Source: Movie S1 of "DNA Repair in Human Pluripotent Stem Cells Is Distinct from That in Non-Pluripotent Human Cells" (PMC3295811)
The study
The authors compare human pluripotent stem cells (embryonic and induced) with non-pluripotent human cells such as fibroblasts, measuring DNA damage, several DNA repair pathways, and how the cells respond to damaging agents including ultraviolet C (UVC) light.

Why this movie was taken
It is the untreated control, not exposed to UVC, for a companion movie of a colony given 10 J/m2 UVC. It shows H9 human embryonic stem cells on a Matrigel-coated chamber slide, in a live-cell chamber at 37 °C and 5% CO2, on an inverted microscope. The image is label-free differential interference contrast (DIC), in grey; there is no fluorescent marker. Single panel. The methods give one image every 30 min; the file has 46 frames. The caption says 24 h, whereas the main text says 18 h, so the exact total time is unsure. No clock or scale bar is visible in the two frames checked.

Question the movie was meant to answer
Without UVC, what happens over time to the colony's extent and to the shape and attachment of its cells?

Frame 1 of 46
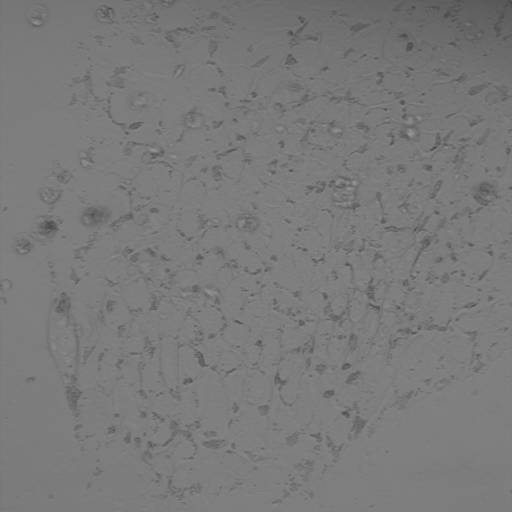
These H9 human embryonic stem cells live as a colony, a flat epithelial sheet. In such colonies, E-cadherin junctions generally join neighbours while integrins grip the laminin-rich Matrigel, and actomyosin tension balances the two. Both attachments support survival, and pluripotent cells usually divide fast and die readily when damaged. UVC makes pyrimidine dimers that stall transcription and replication, so the companion movie tests whether irradiated cells stay attached. This unirradiated colony shows what growth, movement and routine cell loss do on their own.

At the start the colony is attached and well spread. Its cells form a nearly continuous, very thin sheet that gives little DIC contrast, with bare matrix beyond its left and lower-right margins. Smooth pale ovals, probably nuclei, are bordered by dark granular clusters, probably organelles crowded into the scant cytoplasm between them. Cell borders are hard to trace, as expected where flat cells press together. At the left margin, one spindle-shaped cell stretches along the colony edge, its granules gathered at both tips, which suggests it is under tension or migrating. A few rounded, granular bodies sit on or beside the sheet, some out of focus and so above it; they are probably dying or detached cells, although rounded mitotic cells cannot be excluded from one frame.

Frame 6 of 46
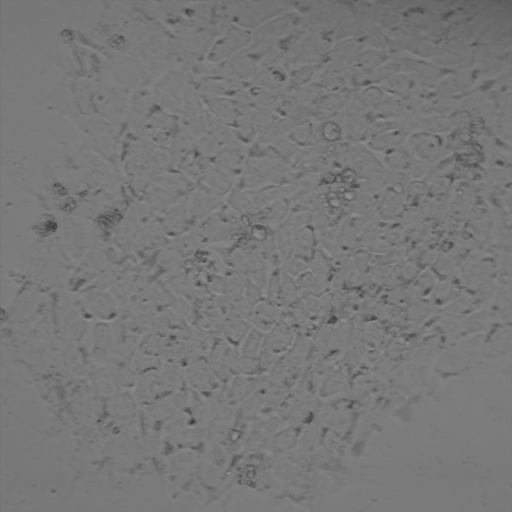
Over about 2.5 h at the stated interval, the colony stays attached and pushes outward at its lower-left margin, where flattened cells now cover matrix that was bare beyond the spindle-shaped cell. This is probably lamellipodial crawling by edge cells still held by their neighbours, with integrins gripping the Matrigel. The spindle cell shortened, became two-lobed by frame 3, and was no longer distinguishable as a spindle by frame 4. Division followed by respreading of the daughters would fit, but no chromosomes are visible, so simple retraction or overlap with a neighbour remains possible.

Meanwhile, some cells are probably dying without UVC. A round cell near the lower edge in frame 3 is replaced by a cluster of small vesicles in frame 4, and similar clusters form within the sheet, as expected of apoptotic fragmentation. The surrounding sheet stays continuous, so this loss is local. Cell borders look sharper, but a focus change could explain that.

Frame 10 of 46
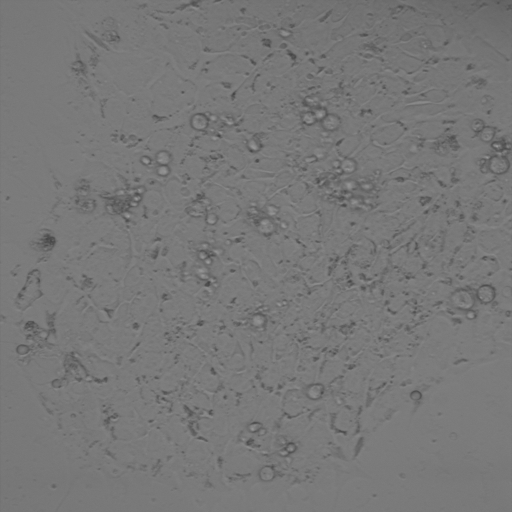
Cell death is spreading within the unirradiated colony, and its margin is starting to withdraw, although the sheet stays attached. Over about 2 h, several cells in its interior follow the same course: a flat cell becomes a dense granular patch, then breaks into vesicles or unequal smooth spheres within one or two frames. This fits apoptotic blebbing, in which actomyosin contraction tears the membrane from its cortex; the pale, smooth spheres could be blebs swelling as membranes fail. Normal mitosis would instead give two similar daughters that respread, and these clusters persist. Neighbours probably squeeze the remains upward and close beneath, since no lasting gaps open. Human embryonic stem cells are known to be primed for rapid apoptosis after mild DNA damage (PMC3219675), but culture or imaging stress could contribute.

The early advance has stopped. Bare matrix grows from about 15% to 18% of the field, mostly at the upper left, where the edge draws back and leaves fine spikes on the matrix. At the lower left, angular and beaded bodies with smooth round knobs appear between frames 9 and 10 where thin cells had lain, so some edge cells there probably collapsed or are dying. The withdrawal is still slight, not wholesale retraction.

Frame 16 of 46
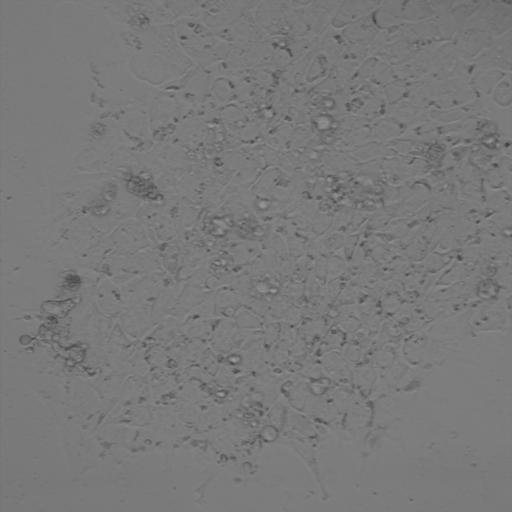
The colony is now drawing inward while staying joined. Over about 3 h its upper-left, lower and lower-right margins withdraw, whereas specks on the bare matrix stay put, so stage drift does not explain it. At the lower edge, cells are left with long, thin tails whose tips still hold the matrix, as expected when a cell body retracts faster than its integrin adhesions release. Actomyosin tension, passed between neighbours through cadherin junctions, is probably outpulling edge adhesion. Clearer outlines of rounded or polygonal cells in the upper sheet would fit compaction and thickening, although focus may contribute.

On the left, the angular cell and granular remains shift inward and gather into a chain, probably carried by the sheet.

Most large, smooth spheres inside the colony disappear by frame 16, leaving granular clusters; they probably burst, collapsed or floated off. Few new ones replace them, so death no longer appears to be spreading as I described at frame 10, and no gaps open.

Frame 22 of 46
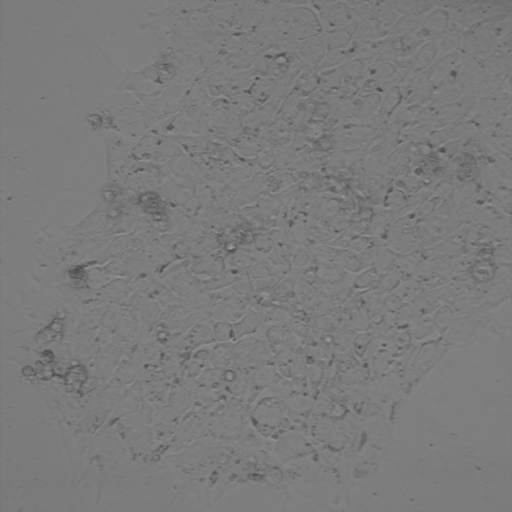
The colony is reshaping rather than shrinking uniformly: it keeps withdrawing at the upper left but spreads again along its lower edge. Over about 3 h, lower-edge cells fill the notch between the earlier trailing tails and push out new thin processes, and a smooth sphere there moves outward with them. Specks on the bare matrix stay put, so this is cell movement, and the inward pull I described at frame 16 was not a lasting colony-wide contraction.

The upper-left margin now forms smooth concave arcs between protruding points, and the lower-right edge straightens. Such shapes suggest an edge under tension, probably from actomyosin pulling between persistent integrin anchorages.

The angular cell at the left turns from smooth to granular, so it is probably dying, while the remains beside it gather into a few compact bodies. Inside, the last large spheres and a broad granular patch fade, through clearance or focus, and oval cells stay closely packed without gaps. Death continues locally, but the sheet remains attached.

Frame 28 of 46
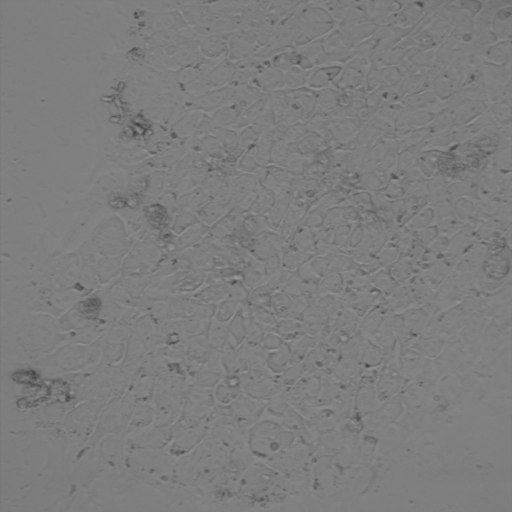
The colony has returned to outward spreading while staying attached, mainly along its lower margins. Over about 3 h, the lower-left and lower-right edges advance, and thin cells with pale, probably nuclear ovals cover matrix beyond the old margin, while fixed specks rule out stage drift. The upper-left edge stops withdrawing but regains little of its concave arcs. The tension I inferred at frame 22 therefore did not lock the margin in place; protrusion and new integrin adhesions probably now outpace contraction along the lower edge.

Death continues at the edge. The angular cell at the lower left collapses onto the neighbouring remains by frame 25. Farther up, thin edge cells lie at frame 25 where a cluster of pale vesicles appears at frame 26, with a spike left on the matrix, and a branched, beaded body follows at frames 27–28. This fits a spread cell rounding, blebbing and fragmenting within about an hour. Another granular cell extends a process, then rounds up as living cells spread past it.

Inside, two granular clusters draw together, and closely packed cells leave no gaps. Near the lower edge, a small dense body appears within one cell's outline at frame 25, beside its probable nucleus, and travels with it through frame 28. The cell may have engulfed a dead fragment, although overlap remains possible.

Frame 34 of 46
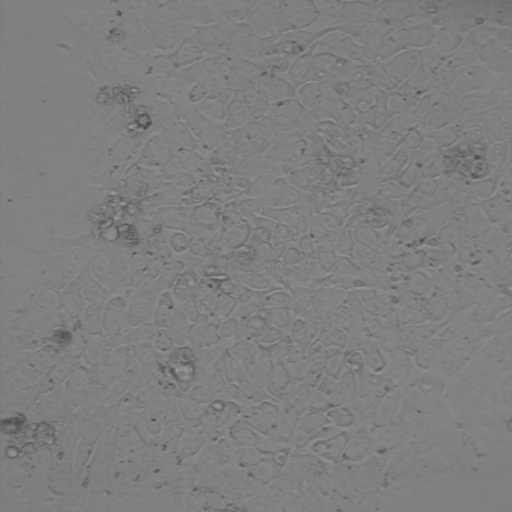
The colony keeps spreading over about 3 h and carries dying cells outward with it. Thin, pale cells cover more matrix at the lower-left and lower-right margins and now at the upper left too, while specks on the bare matrix stay fixed. Near the lower left, the rounded granular cell and the cluster of remains both travel outward by degrees, so they probably ride on or stick to crawling edge cells. Continued lamellipodial protrusion and adhesion turnover would explain this; division may add cells, but I cannot identify a clear mitosis.

Death continues locally. At the left margin, two granular bodies join into one cluster and several smooth spheres emerge abruptly at frame 32, consistent with blebs swelling as membranes fail. The beaded body above stays branched beside a compact vesicle mass and never respreads, favouring fragmentation. In the lower-left interior, a pale, swollen body appears between frames 33 and 34 where a flat cell outline had been, and an older small ring-shaped remnant is drawn against it. It is probably a newly dying cell, although settling debris is possible. The surrounding cells stay closely packed without lasting gaps, so the sheet tolerates these losses.

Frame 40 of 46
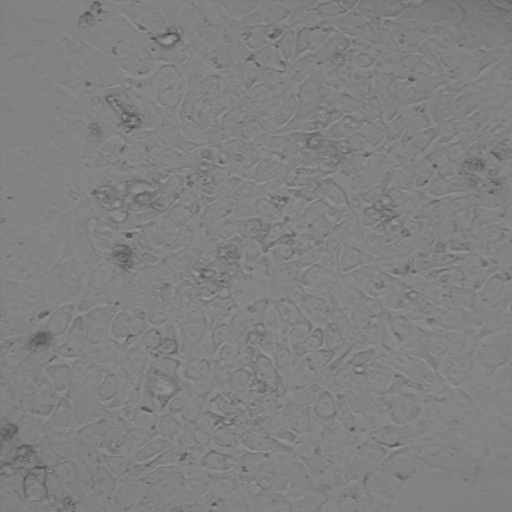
The colony is still gaining ground, mostly by filling its left margin. Over about 3 h, thin cells spread outward around the dead bodies at the upper left, and lower-left cells send out fine processes, while a fixed speck on the bare matrix confirms real movement. The dark granular cell near the lower left drifts farther outward, again probably carried by crawling neighbours. Living cells behind it show rounder, clearer outlines, perhaps from closer packing, although focus may contribute.

The pale body in the lower-left interior pulls apart from the older granular remnant by frame 36. It stays smooth and bright without dividing or respreading, which favours a swollen, dying cell over one rounded for mitosis. An angular cell outline later surrounds it, so a neighbour may be overlapping or engulfing it. At the left margin, a granular mass separates from the sphere cluster, and the beaded remains above draw into a chain as one clump is carried outward, probably pulled by moving cells. A compact bright body appears at the upper left in frame 40; it could be dying or rounded for mitosis.

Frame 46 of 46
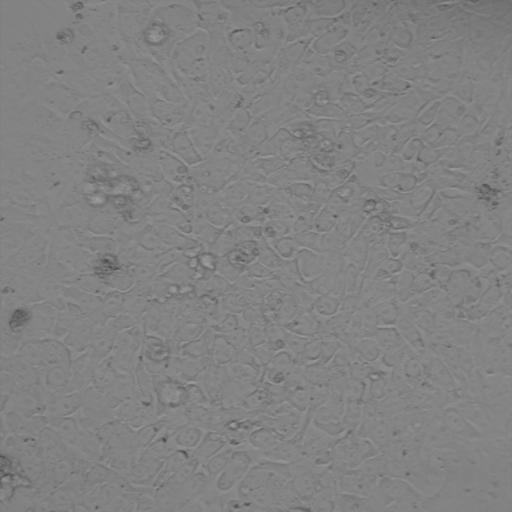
The unirradiated colony ends the movie attached and still spreading. Over about 3 h, thin cells cover more matrix along the left and lower-right margins, while a speck on the bare matrix stays fixed. Two dark granular cells at the left travel outward by degrees, probably carried by crawling neighbours.

Death remains local. The compact bright body at the upper left becomes a round, granular-rimmed body by frame 41 and persists without dividing, which favours dying over mitosis. The beaded chain breaks into separate clumps. Inside the colony, smooth spheres appear abruptly at frame 46 beside an old granular cluster, probably late blebs swelling as membranes fail. The pale fragment at the lower left sits in a pocket inside or between neighbours; engulfment is plausible but unproven.

Without UVC, then, the colony retracts temporarily but later spreads farther. Its living cells change shape yet keep a continuous, attached sheet, so scattered death and brief retraction are the baseline for judging the irradiated colony.

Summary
Cadherin junctions are known to hold human embryonic stem cells in a sheet, integrins anchor it to Matrigel, and actomyosin tension works against that grip. Such colonies are known to be ringed by contractile actin tied to large, stable edge adhesions (PMC6802214). The shifting balance between pull and grip probably explains this colony's behaviour. Times assume 30 min per frame, about 22.5 h in all; an 18 h total would shorten them.

The colony begins flat and spread, and its lower-left edge advances by about 2.5 h, when roughly 15% of the field is bare matrix. By 4.5 h, scattered cells break into vesicles and smooth spheres, probably by apoptosis, and the upper-left margin has begun to withdraw. By 7.5 h much of the margin has pulled inward, leaving thin tails still attached and about 23% of the field bare. At 10.5 h the upper-left edge is drawn into concave arcs, while lower-edge cells are spreading again. From about 12 h spreading dominates, first along the lower margins and later at the upper left, and by 22.5 h only about 3% of the field looks bare. Death continues locally, and moving neighbours probably carry the remains, but no lasting gaps open. Division probably contributes cells, but I identified no clear mitosis.

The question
Without UVC, the colony stays attached and ends more extensive within the field, after a temporary retraction. Its living cells remain a continuous sheet; edge cells flatten and extend processes, while interior cells gain clearer rounded or polygonal outlines. Only scattered cells round up, fragment or stand apart.

The movie answers clearly on attachment and partly on extent and shape. Frames 10, 16 and 22 show retraction, frames 28, 34 and 46 show recovery. The colony runs beyond the field, so total area cannot be measured, and focus may contribute to the sharper outlines. In the companion movie, rounded, apparently loose cells cover most of the field by its eighth frame, a change never approached here, although its field differs. One colony of each cannot show how typical this is.

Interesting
1. A burst of dying cells overlaps the start of retraction: smooth spheres multiply from about frames 5–7, peak at frames 9–12, and are mostly gone by frame 20, while the margin withdraws from about frames 7–8 to 16. The colony then recovers. A transient stress, perhaps from transfer to the chamber, could cause both. I am fairly confident of the timing, not the cause. Caspase and myosin reporters, longer acclimatisation and unimaged controls would test it.

2. The dark granules between nuclei are abundant early and decline gradually after about frame 8, becoming sparse in much of the sheet by frames 22–46. Organelles may have dispersed or changed as cells changed shape. Focus shifts, evident between frames 1–2 and 8–9, could add to this, so confidence is low. Mitochondrial, lysosomal and lipid dyes with z-stacks would identify the granules and control for focus.

3. Living cells may engulf their dead. Near the lower edge, a small dense body appears inside one cell's outline at frame 25, travels with that cell for several frames, and turns paler and ring-like from about frame 30. In the lower-left interior, a pale, swollen body from frame 34 later sits in an angular pocket (frames 38–46). Mouse blastocyst cells are reported to clear apoptotic neighbours (PMC8085119), but overlap is possible in both cases; confidence is low to moderate. Mixed colonies with membrane labels and a pH-sensitive dye on dying cells would show whether fragments enter acidic compartments.

